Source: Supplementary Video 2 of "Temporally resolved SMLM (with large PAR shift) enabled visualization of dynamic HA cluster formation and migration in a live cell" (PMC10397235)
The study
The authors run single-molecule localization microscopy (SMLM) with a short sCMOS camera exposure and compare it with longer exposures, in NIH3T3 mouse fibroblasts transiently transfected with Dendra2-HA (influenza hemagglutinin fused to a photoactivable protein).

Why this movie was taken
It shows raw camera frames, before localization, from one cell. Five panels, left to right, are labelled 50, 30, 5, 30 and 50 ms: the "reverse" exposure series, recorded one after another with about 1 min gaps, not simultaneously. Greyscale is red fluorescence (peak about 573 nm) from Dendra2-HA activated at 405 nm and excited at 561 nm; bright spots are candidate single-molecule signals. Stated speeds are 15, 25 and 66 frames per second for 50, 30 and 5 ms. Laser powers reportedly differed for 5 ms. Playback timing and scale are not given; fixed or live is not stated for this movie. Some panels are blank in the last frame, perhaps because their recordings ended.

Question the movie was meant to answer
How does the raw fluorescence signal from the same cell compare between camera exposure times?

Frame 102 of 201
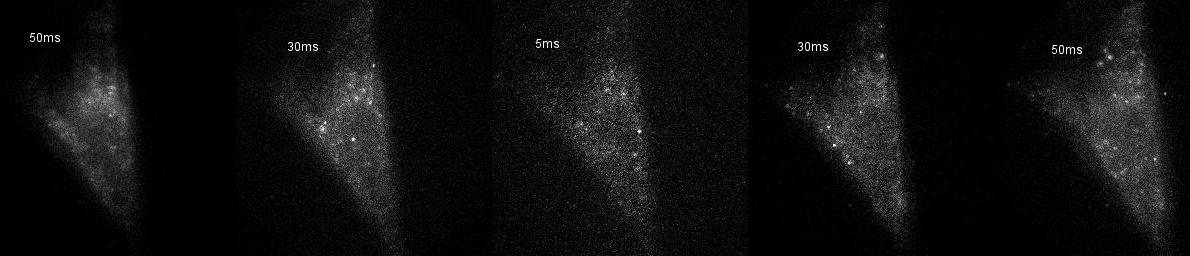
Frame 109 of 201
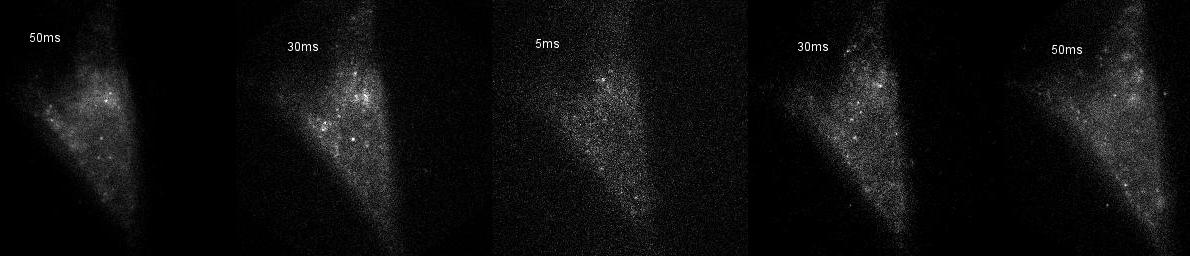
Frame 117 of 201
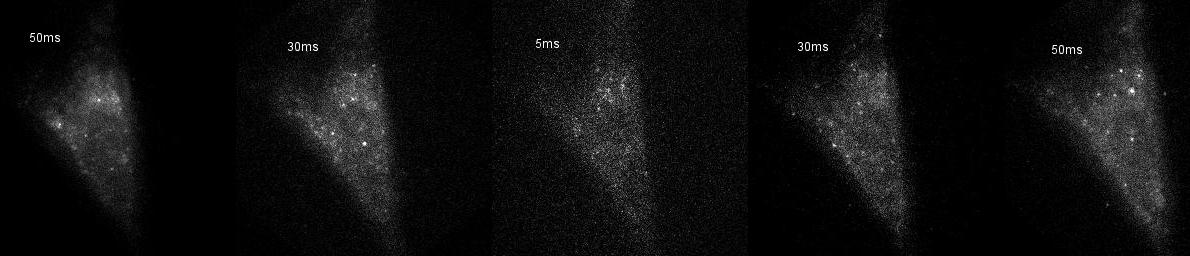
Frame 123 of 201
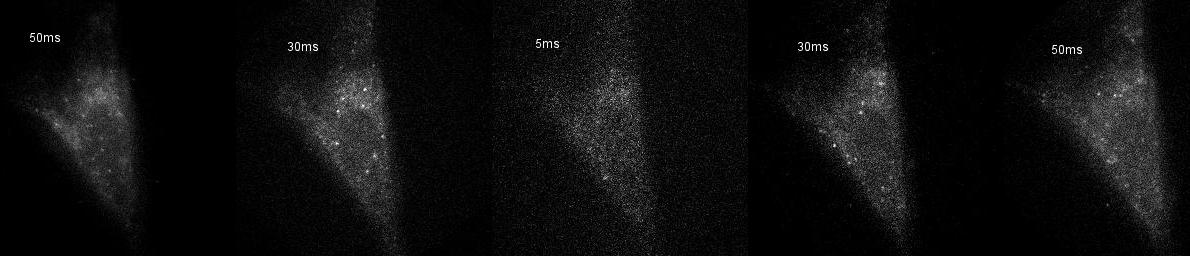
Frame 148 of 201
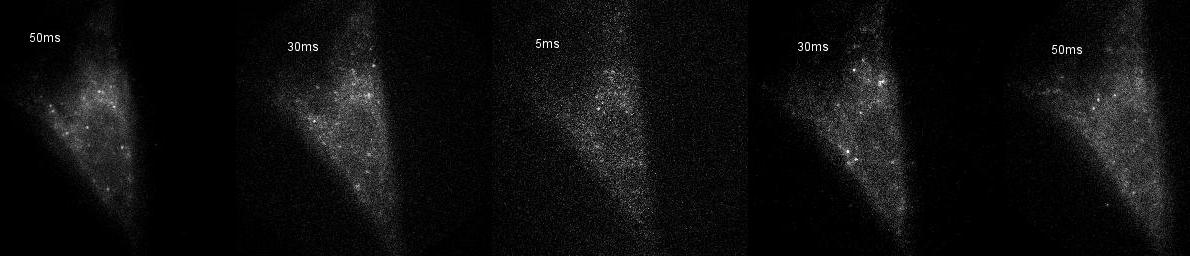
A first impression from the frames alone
One fixed Dendra2-HA site is lit in nearly every sampled frame for about 100 frames. Seen: a compact spot appears at the same place in essentially every close-up from frame 98 to 200 (for example 98, 109, 126, 138, 149, 166, 178, 189, 200). A bright spot is also there at frames 56 and 58, but none is evident in frames 1-52. Brightness varies and displacement is not measurable. This is far longer than the 10-20 frame maximum in the earlier summary, which needs correcting for this recording. If frames are consecutive, the run is roughly 7 s at 15 fps. Known: a photoconverted Dendra2 usually bleaches much sooner under SMLM excitation. Inference: the site is probably not one freely diffusing molecule. It could be an immobile HA assembly whose members emit in turn, an HA-loaded structure anchored at the membrane, an unusually photostable or non-Dendra2 particle, or an sCMOS pixel with telegraph noise, although its apparent width resembles other spots. A multi-emitter site could be miscounted as a cluster or serve as a built-in drift marker.

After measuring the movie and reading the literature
One spot stayed lit about 105 frames
In one of ten recordings, a sharp motionless spot flashed for 7 frames, went dark for about 34, then stayed lit for the last 105 frames, most simply because one unusually long-lasting fluorescent tag blinked off and on, although its identity was not tested.

Two limits come first. This is one site, in one of ten recordings from two cells, and no control in the movies tests what emits the light.

What is seen is secure. In the second 50 ms recording a point is dark for 54 frames, bright in frames 55-61, dark again until about 95, then lit to frame 200, when the panel ends. It was therefore lit for at least 105 frames, or 7 s if frames are consecutive. It is as wide as neighbouring spots. Per-frame positions show no step, while a simulated hand-over to an emitter 0.1 px away is detected. A bad camera pixel, frozen frames and chance alignment of sampled frames do not fit.

The first reader inferred something other than one freely diffusing molecule. Immobility holds. Emission in turn finds no support within the run: there is no gap, no movement and no step of 25% or more. Brightness is not perfectly flat, however; it varies slightly (p=0.02), and steps near 10% would be missed half the time. The earlier flash sits at the same point within about 0.05 px but is at least 1.6 times brighter and partly clipped. Separate flashes within 0.25 px occur as 12 pairs among 439 runs, where about 0.2 are expected, in four of six recordings. I infer one immobile tag molecule that blinked off and returned (about 60%). A second molecule in the same assembly, or a photostable impurity, remains possible. Nothing was persistently lit there in the three alignable earlier recordings.

How exceptional is it? It is the longest blinking run found; the next are 75, 68, 59, 49 and 48 frames, some of them merged spots. Its own panel's exponential predicts 0.012 such runs, and the pooled tail about 0.2. In exposure time it exceeds the next by more than twofold. It may be a true outlier, but one event cannot define a class.

The paper merges repeats, and its histogram ends at 75 ms; none of its seven figures shows on-times. The nearest work is the same group's 'fortunate molecules', Dendra2 tags lasting 2-4 frames. Dendra2 blinking in fixed cells and outliers with excessive blinking in other labels are also known. What remains is one extreme example. It carries a practical caution: if merging failed, this site could supply about 100 localizations, above the supplement's 35-molecule cluster threshold; whether it did is untested.

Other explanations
1. Photostable non-Dendra2 impurity or endogenous fluorophore, about 20%. For: outlying duration; permanently lit spots exist, e.g. (1108,206), (851,205) and (405,129) in the other movie. Against: dark in 88 of the first 95 frames; nothing persistently lit at the matched place in 3 of 3 alignable earlier recordings (registration r 0.64-0.82; the first panel failed, r=0.04), although sporadic signal occurs there. Not excluded.
2. Two or more HA-Dendra2 emitters at one tight site, about 17%. For: brighter first burst; slight brightness change. Against: during the 105 frames no gap, no centroid step, no step >=25%. Emitters separated by less than 0.1 px, or differing in brightness by about 10% or less, cannot be separated. Most plausible form: burst and long run are different molecules of one assembly.
3. Anchored structure carrying many HA, about 2%. Against: ordinary brightness and single onset.
4. Camera pixel with telegraph noise, <1%. Against: PSF-wide, sub-pixel centred; not persistently lit at the same panel position in other recordings, though exact chip mapping is unknown because panels are cropped.
5. Repeated frames or unrelated spots coinciding in sampled frames, <1%. Against: full trace and frame differences.

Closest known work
Nearest: PMC11666785 (opened, keyword passages), same group, 2024: 'fortunate molecules', Dendra2-tagged molecules in fixed NIH3T3 cells emitting longer than average and seen in consecutive frames. Same: long on-time, label, cell line. Differs: 2-4 frames used, Dendra2 on actin, tubulin and a mitochondrial target. Left as new: only one >=105-frame example with an earlier flash at the same point, on Dendra2-HA.
PMC4051587 (opened, keyword passages): Dendra2-actin in fixed cells; bleaching, blinking and recovery measured, monoexponential; fixed dipole orientation lengthens or shortens traces. Differs: no multi-second uninterrupted event in the passages read.
PMC7536177 (opened, keyword passages): PS-CFP2, mEOS3.2 and dyes blink over seconds with outliers that defeat merging and mimic clusters. Differs: not Dendra2.
PMC10397235 (opened): source.

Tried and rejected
My first draft said a 0.1 px hand-over exceeded any shift between window means; those means span 0.13 px, so that was wrong. The per-frame test replaced it. The earlier 're-lighting is common' is narrowed to 12 pairs in 439 runs after requiring gaps of >=10 frames. 'Clipped in 5 of 7 frames' is corrected to 4.
The run finder first returned exposure labels; they were masked. Several comparison runs are not single emitters: O_30b 68 frames moves >1 px and widens, O_30b 75 moves about 0.2 px, M_30b 59 varies in brightness, so the tail is overestimated. Onset together with a spot outside the cell at frame 97 was considered: only 2 runs began in each of frames 96-98 (mean 0.4) and that spot went out after frame 118; a shared light change is not fully excluded. Pixel size is uncertain, so distances stay in pixels. AVI compression and 8-bit clipping limit brightness tests. Expected counts rest on simple exponential extrapolation.

